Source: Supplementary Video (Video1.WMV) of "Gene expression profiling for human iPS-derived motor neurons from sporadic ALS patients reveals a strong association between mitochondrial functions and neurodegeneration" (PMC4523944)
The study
The authors reprogram fibroblasts from motor nerve biopsies of sporadic ALS patients and non-ALS subjects into human induced pluripotent stem cells (hiPSCs), using a lentivirus carrying OCT4, SOX2, KLF4 and CMYC. They differentiate the hiPSCs into motor neurons for gene expression profiling, and test whether the cells can also form other cell types.

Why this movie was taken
It belongs to the test of differentiation potential. ALS patient hiPSCs were taken through a commercial cardiomyocyte differentiation kit (medium A, then medium B, then maintenance medium from day 8 to day 14) and examined at about day 14. It is a single panel of a living culture in transmitted light; no fluorescent marker is described for it. The frames are labelled 40X. There is no scale bar or clock, and the frame interval is not stated. The tilted picture edge and black borders suggest, but do not prove, that a screen was filmed, so whole-picture shifts may come from the camera.

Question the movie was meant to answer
How do the cells behave at the end of this protocol, is there any movement within the culture, and if so where and with what timing?

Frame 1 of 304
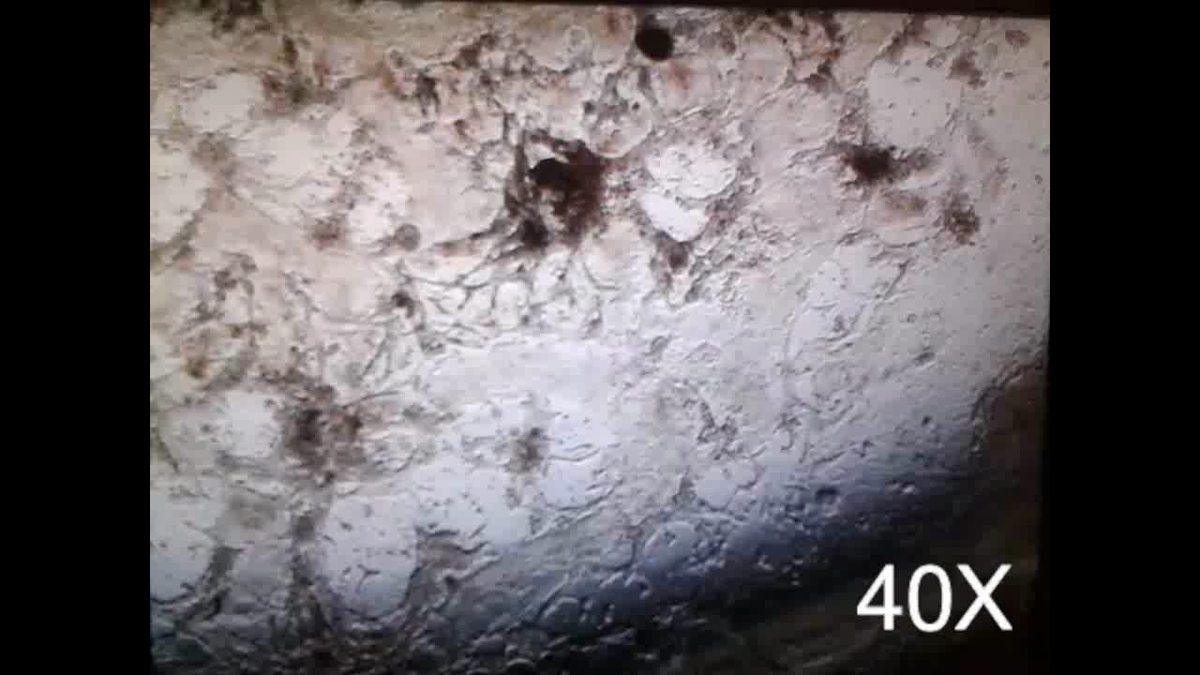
By about day 14 of the kit, these ALS patient hiPSCs should have passed through mesoderm and cardiac progenitors to early cardiomyocytes. In other hiPSC cultures, such cells beat without nerves: leaky membrane currents and calcium cycling from the sarcoplasmic reticulum trigger action potentials, calcium enters and is released, myosin pulls on actin in the sarcomeres, and gap junctions carry the excitation from cell to cell so that a whole patch shortens together. The movie asks whether any cells here contract by themselves, where, and with what rhythm.

At this moment the culture is a mixed, uneven tissue. Cells have piled into dense clumps thick enough to block the transmitted light, and the largest sends tapering strands into a branching network that spans a thinner layer of flattened cells. Bare or very thin gaps lie between the strands, suggesting that the cells have condensed and pulled the sheet together, although patchy attachment or cell loss would leave similar gaps. The clumps and their strands are probably the likeliest sites of beating, but dark material there may also include dead cells. Without a marker, one still frame cannot identify cardiomyocytes or show contraction; rhythmic local shortening against still neighbours would be the functional evidence.

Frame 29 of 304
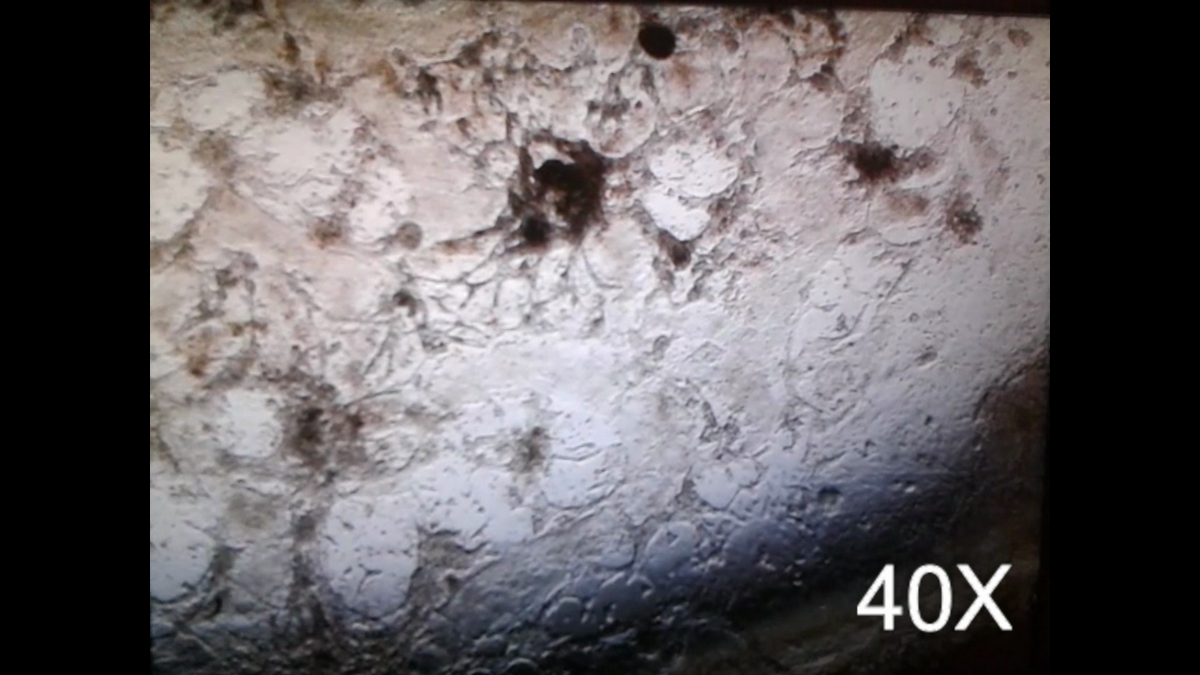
The largest clump contracts. It rests until about frame 15, then within three or four frames its cells shorten together: tissue on all sides moves inward, the clump narrows by about 3%, and the pale tissue between its two knots fills in and darkens. The tapering strands are drawn toward it by up to about 5% of its width, a pull that fades to almost nothing at the network's far node. The thin sheet and the large clump in the lower network stay still, so neither camera movement nor refocusing explains this local, inward motion. The contraction is still held at the end.

The remote dark clump, across the bare spaces from the largest, starts the movie already shortened, relaxes by about frame 10, and shortens again within a few frames of the largest clump. Near-coincident onset suggests shared excitation, although one event cannot establish that.

In the differentiation setting, the likeliest cause is a spontaneous action potential that admits calcium, triggers release from the sarcoplasmic reticulum and lets myosin pull on actin. Single hiPSC-derived cardiomyocytes elsewhere shorten in about 0.16 to 0.45 s (PMC3984432). If this file plays at 30 frames per second, this shortening took about 0.1 s, but the frame interval is not stated.

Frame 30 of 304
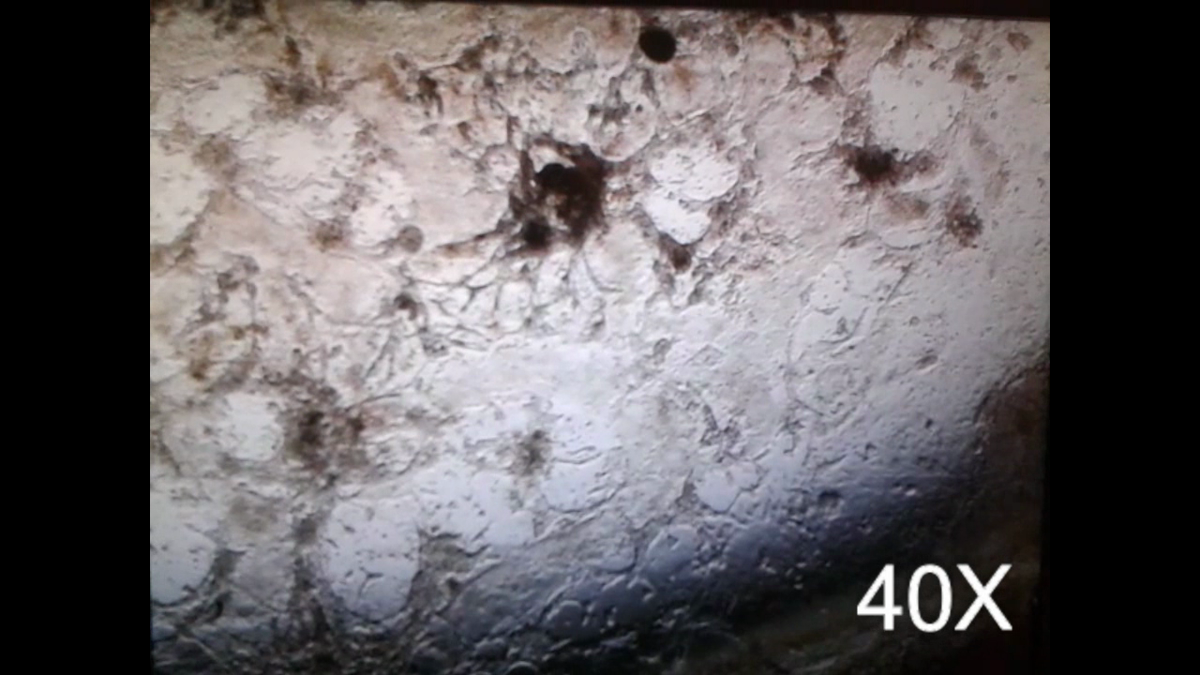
The largest clump and the remote dark clump simply hold the contraction they began earlier. The interior of the largest stays filled and its strands stay drawn in, while the large clump in the lower network remains relaxed. In this single frame step the whole picture also shifts by a similar small amount everywhere, which is camera movement and not a new pull on the tissue.

Holding for more than ten frames after a shortening of only three or four means the cells stay active well past the initial twitch. If they are cardiomyocytes, calcium is probably still raised by a long action potential or is being cleared slowly, so myosin keeps cycling on actin. The strands, stretched beyond the point where they are pulled in, would store elastic force for the return. A single step cannot show when release will come.

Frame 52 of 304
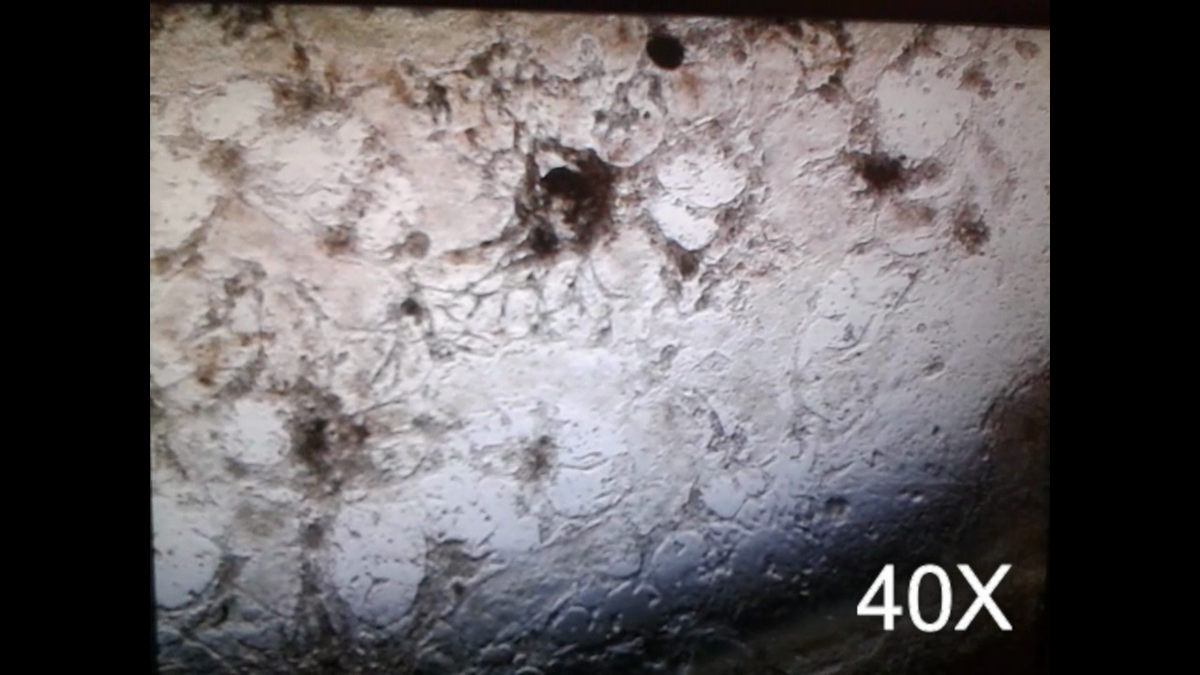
The two largest clumps now change in opposite directions. The large clump in the lower network contracts at about frames 32 to 36, some 16 frames after the largest clump did: tissue around it moves inward, its long axis shortens by about 2.5%, and its core darkens. The largest clump then relaxes between about frames 41 and 52. The pale tissue between its knots reopens, and the strands slide back outward. The remote dark clump stays contracted.

The far node gives two brief pulses: it compacts with the lower clump, loosens by about frame 40, and compacts again near frame 45. The rounded body nearby darkens with that second pulse, so it is not an independent still control; it may be contractile, or sit on contractile cells.

Opposite phases in the same field rule out a shared focus change. In the largest clump, calcium is probably being removed so that myosin releases actin and the strained strands pull the tissue open, while the lower clump is still activated. The lag suggests separate pacemaking or slow, weak coupling through the network.

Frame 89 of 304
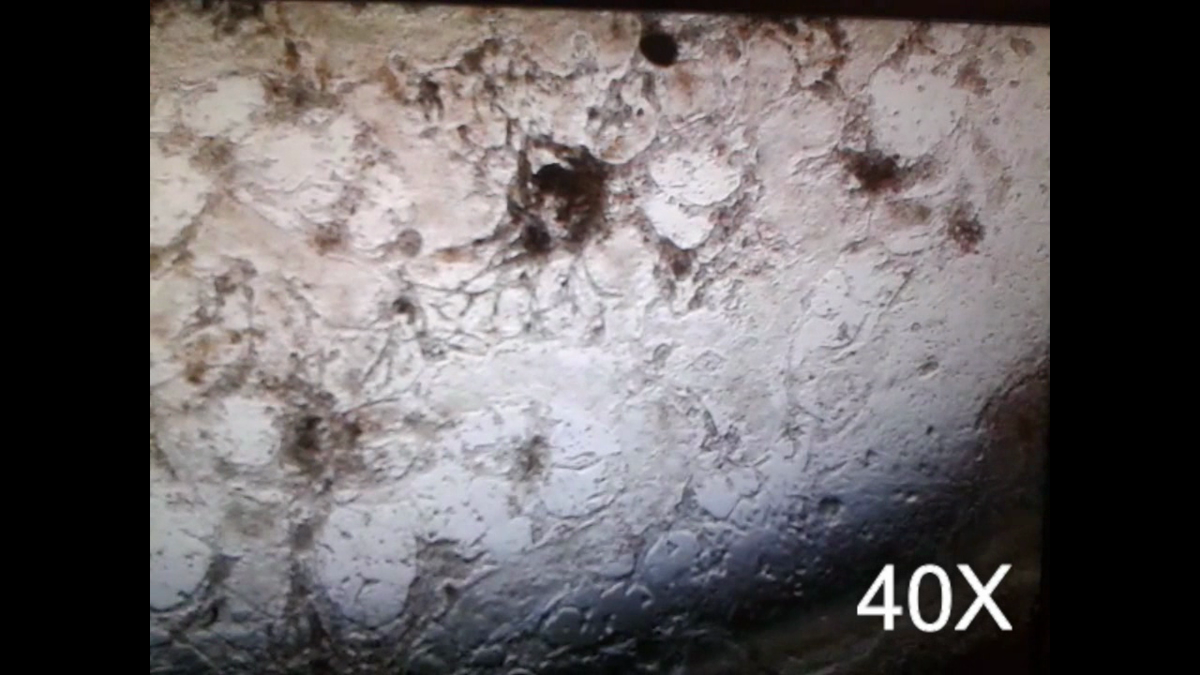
The rest of the beating tissue relaxes while the largest clump stays at rest. The far node loosens and the rounded body near it brightens within a few frames. The remote dark clump lets go between about frames 63 and 72, and the large clump in the lower network between about 74 and 82, when its core lightens and the surrounding tissue moves back outward. By frame 89 all of them are relaxed.

The patches therefore differ in how long they hold a contraction: about 30 frames in the largest clump, but roughly 45 in the remote and lower clumps. Relaxation takes about eight frames, slower than the three or four of shortening, as expected if calcium must be pumped away before myosin releases actin. Different calcium handling, action-potential length or stiffness could set the different holding times; this movie does not report which.

The largest clump keeps its gap under the upper rim and its pale interior open throughout, confirming that the loosening seen by frame 52 was a completed relaxation and not a passing change in sharpness.

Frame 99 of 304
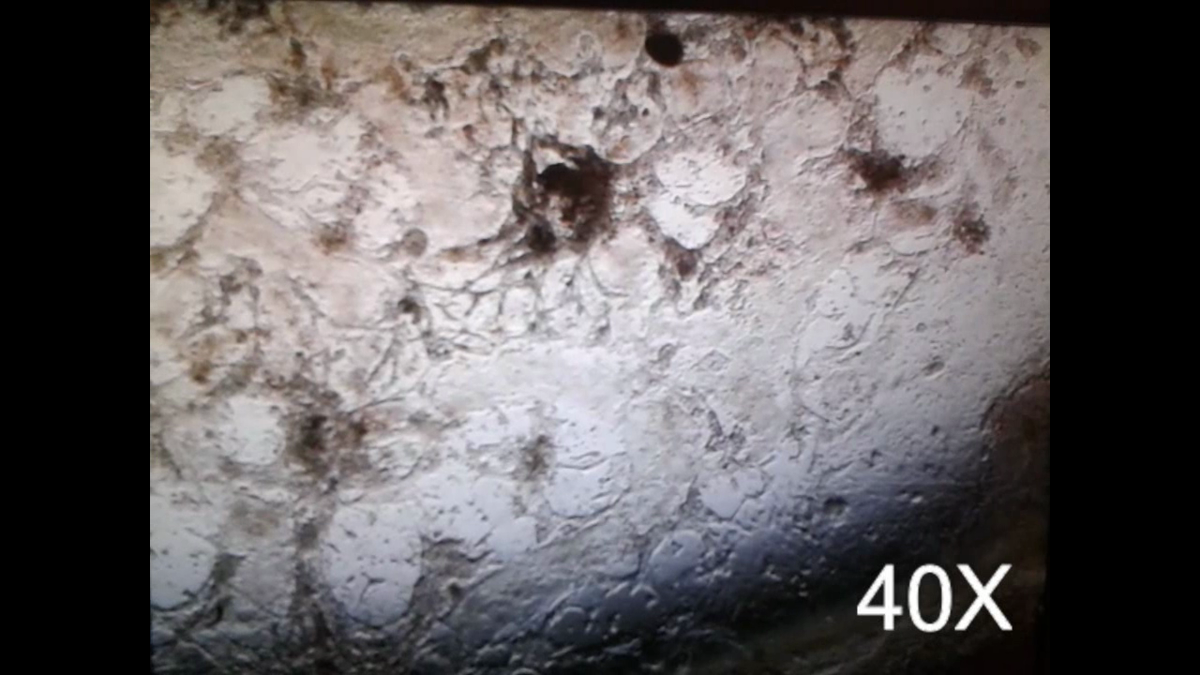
The culture is quiet between beats. The largest clump, the remote dark clump, the large clump in the lower network and the far node all stay in their relaxed shapes. The pale tissue in the largest clump remains open with almost constant brightness, and the strands keep the slack-side positions they returned to. What displacement there is moves all the cells together, as camera movement does.

This is the counterpart of diastole: if these are cardiomyocytes, calcium is low, most myosin is detached, and pacemaking currents are slowly depolarizing the cells toward the next action potential. A full rest of every patch, after each had contracted at its own time, shows that the contractions were transient and reversible and not a lasting retraction of the sheet.

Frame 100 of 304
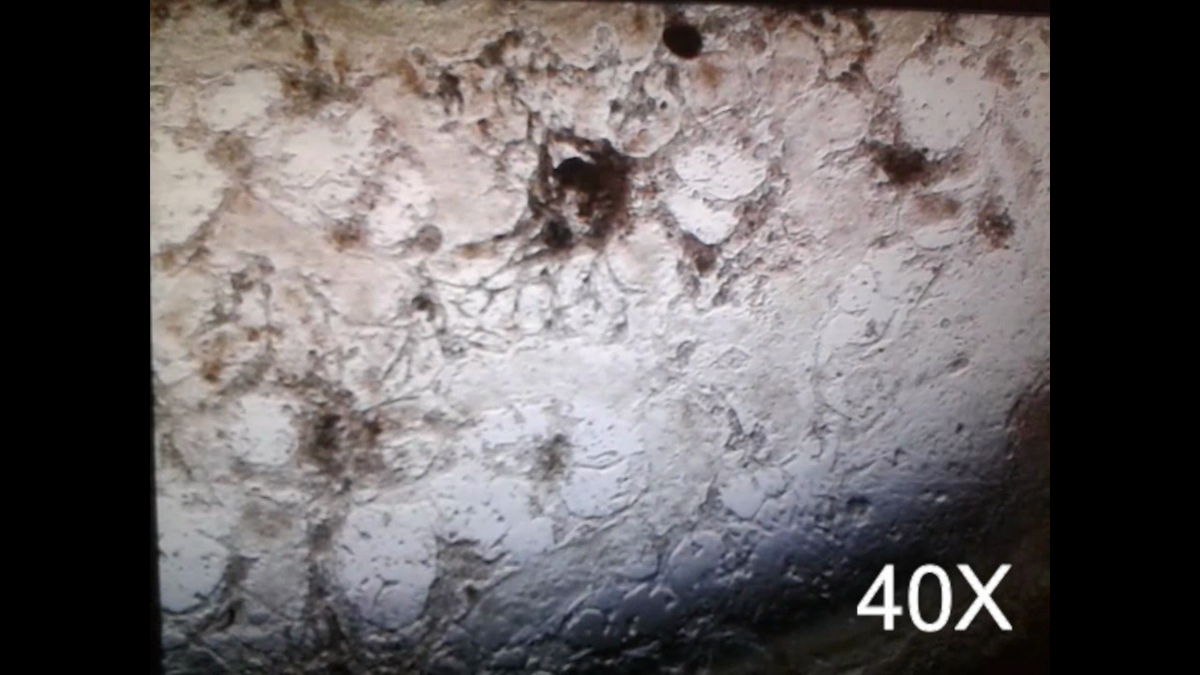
The culture stays at rest through an abrupt shift of the whole picture. The largest clump, the far node of its network, the rounded bodies and the remote clumps all jump the same way in one frame. The jump grows smoothly across the field, regardless of tissue type or distance from a clump, and it comes with a lasting change in scale of about 2%, as a knocked camera or a join in the recording would produce. A beating patch would instead draw its neighbours inward and fade with distance, as the largest clump did earlier.

All the contractile patches are relaxed both before and after the jump, so no beat is hidden in it. If the recording was joined here, however, an unknown amount of time could be missing, and the interval between the beats on either side should not be used as a measured beating interval.

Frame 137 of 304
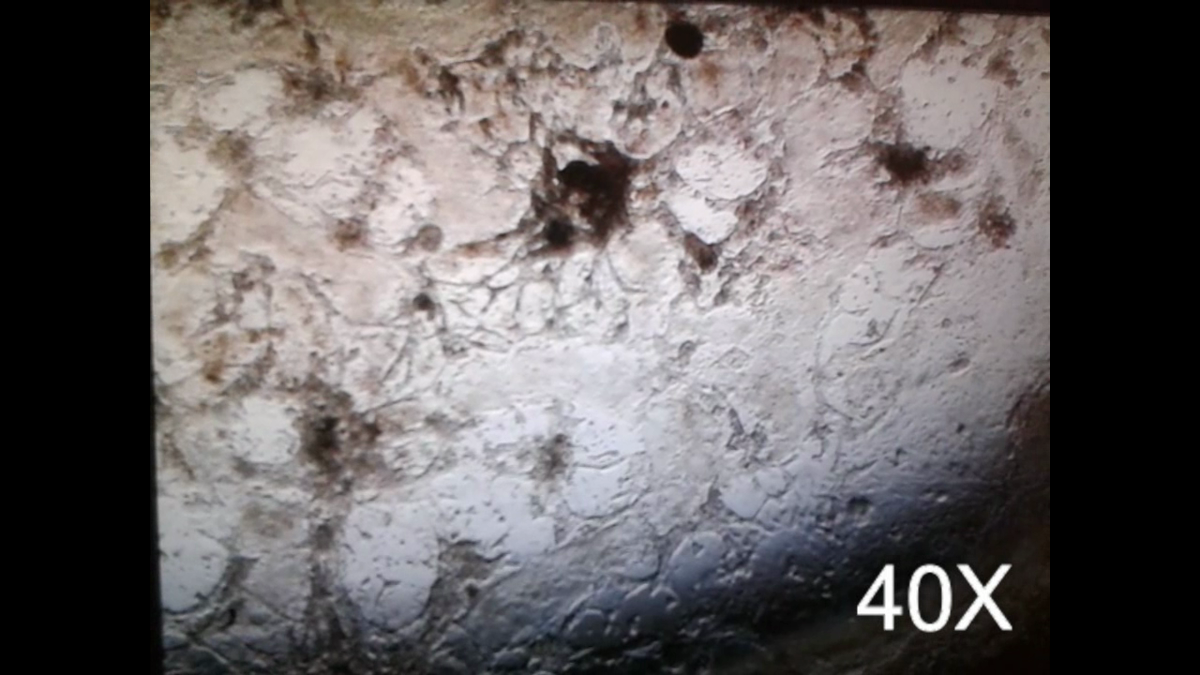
The largest clump beats again, and this time the other patches join it almost at once. All are at rest until about frame 117. The largest clump then does most of its shortening in one frame step, at frames 118 to 119, with its interior filling and the strands drawn inward. The large clump in the lower network shortens at frames 119 to 122, as does the remote dark clump. The far node compacts at frame 119, loosens by about 128 and compacts again from 130, when the rounded body beside it darkens too: the same double pulse as before.

The three clumps are still contracted at frame 137. In the largest, tissue near the lower knot is pulled in while the strand farther out toward the far node lengthens, so end-to-end distance hardly changes even though force is passing into the network.

The repeated sequence of fast shortening and sustained hold is what spontaneously active cardiomyocytes would produce. The lower clump trailed by about 16 frames last time but by only one or two now, so conduction at a fixed delay does not explain both. More likely, separate pacemaking patches happened to fire together, or coupling between them varies.

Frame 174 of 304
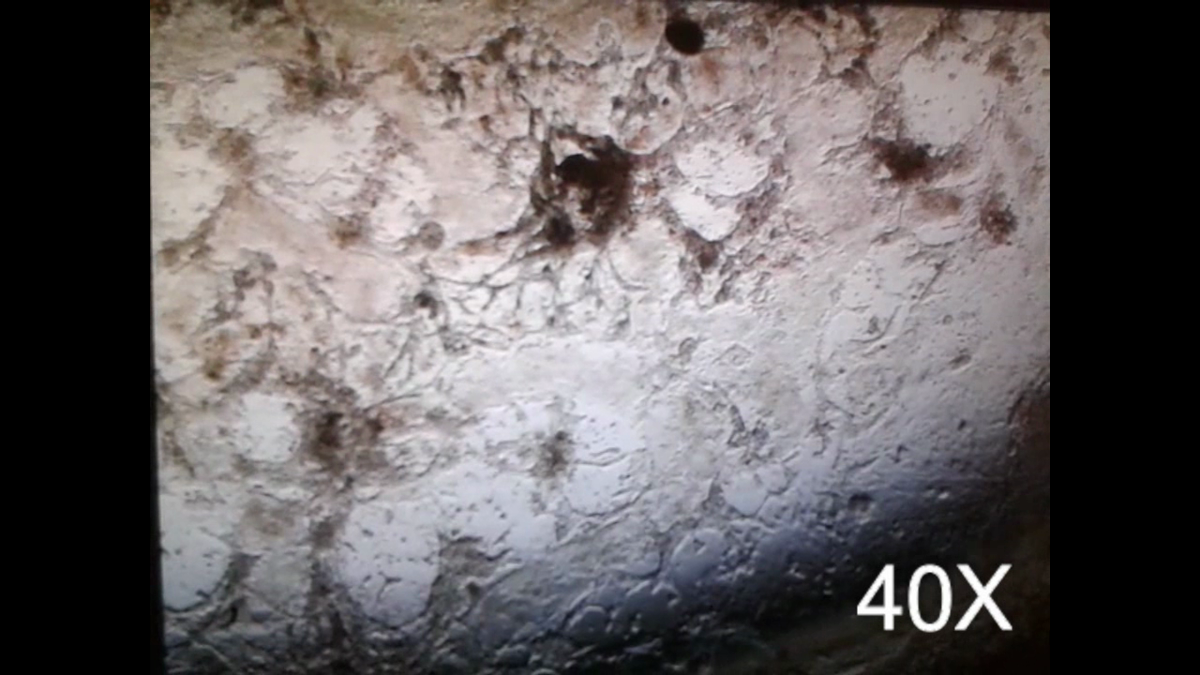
The beating patches relax one after another. The far node loosens by about frame 141 and the rounded body beside it brightens. The largest clump lets go between about frames 147 and 154: its pale interior reopens and the strands slide back outward. The remote dark clump and the large clump in the lower network follow at about frames 158 to 168. All are at rest by frame 174, while the thin sheet between them has kept its position and texture.

The largest clump held its contraction for about 30 frames and the lower and remote clumps for about 40, much as in the previous beat. Starting almost together but releasing some 15 frames apart points to differences within the patches, such as action-potential length, calcium removal or stiffness, and not to a signal travelling between them.

The staggered release also separates contraction from focus, because a return of sharpness would have opened every clump together. The clumps' earlier darkening was thickening of tissue as it shortened, and their paling is its release.

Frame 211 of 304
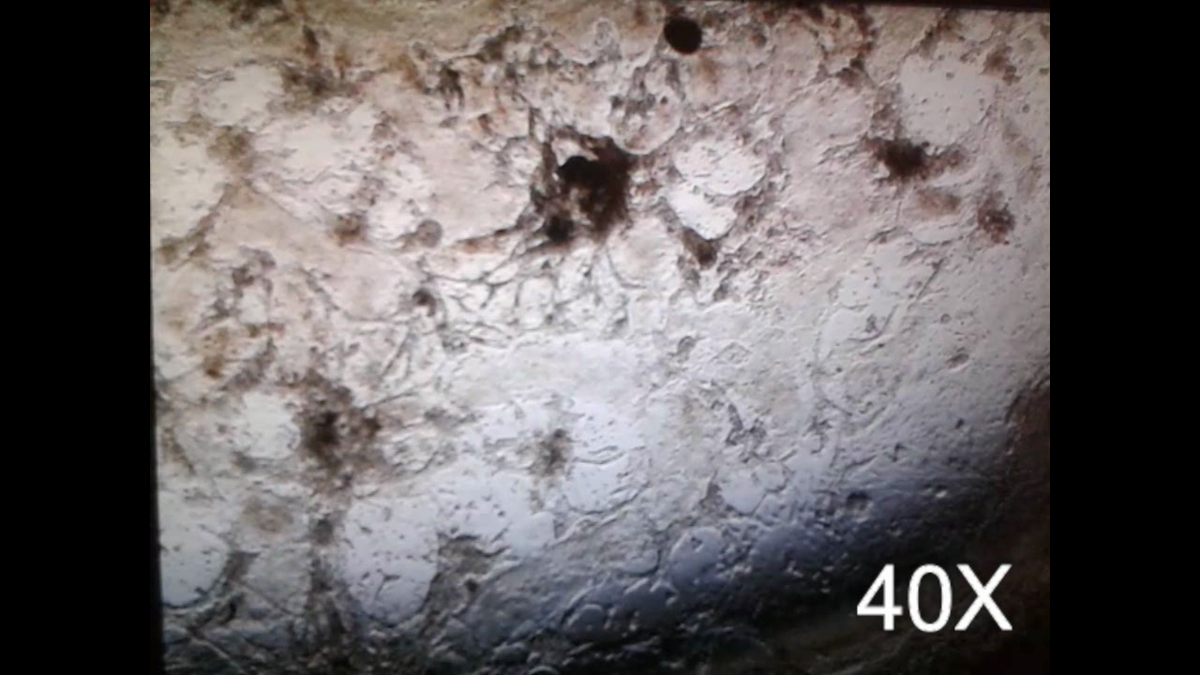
A third beat begins. After resting until frame 191, the largest clump shortens at about frames 192 to 195, its interior filling and its strands being drawn in. The remote dark clump follows at frame 195 and the large clump in the lower network at about 197 to 200. The far node compacts last, near frame 200, and has loosened again by about 207, with the rounded body beside it darkening and brightening in step. At frame 211 the three clumps are still contracted but the node is not.

The largest clump has fired about 74 frames after its previous beat and the lower clump about 78 frames after its own. If the file plays at 30 frames per second, that is roughly one beat every 2.5 s, or 24 per minute, inside the range of 12 to 66 per minute reported for single hiPSC-derived cardiomyocytes (PMC3984432).

The lower clump's delay is now about five frames, after about 16 in the first beat and one or two in the second. Clusters of human stem-cell-derived cardiomyocytes keep their own intervals when apart and lock together once joined (PMC8178324); these patches look loosely coupled at most.

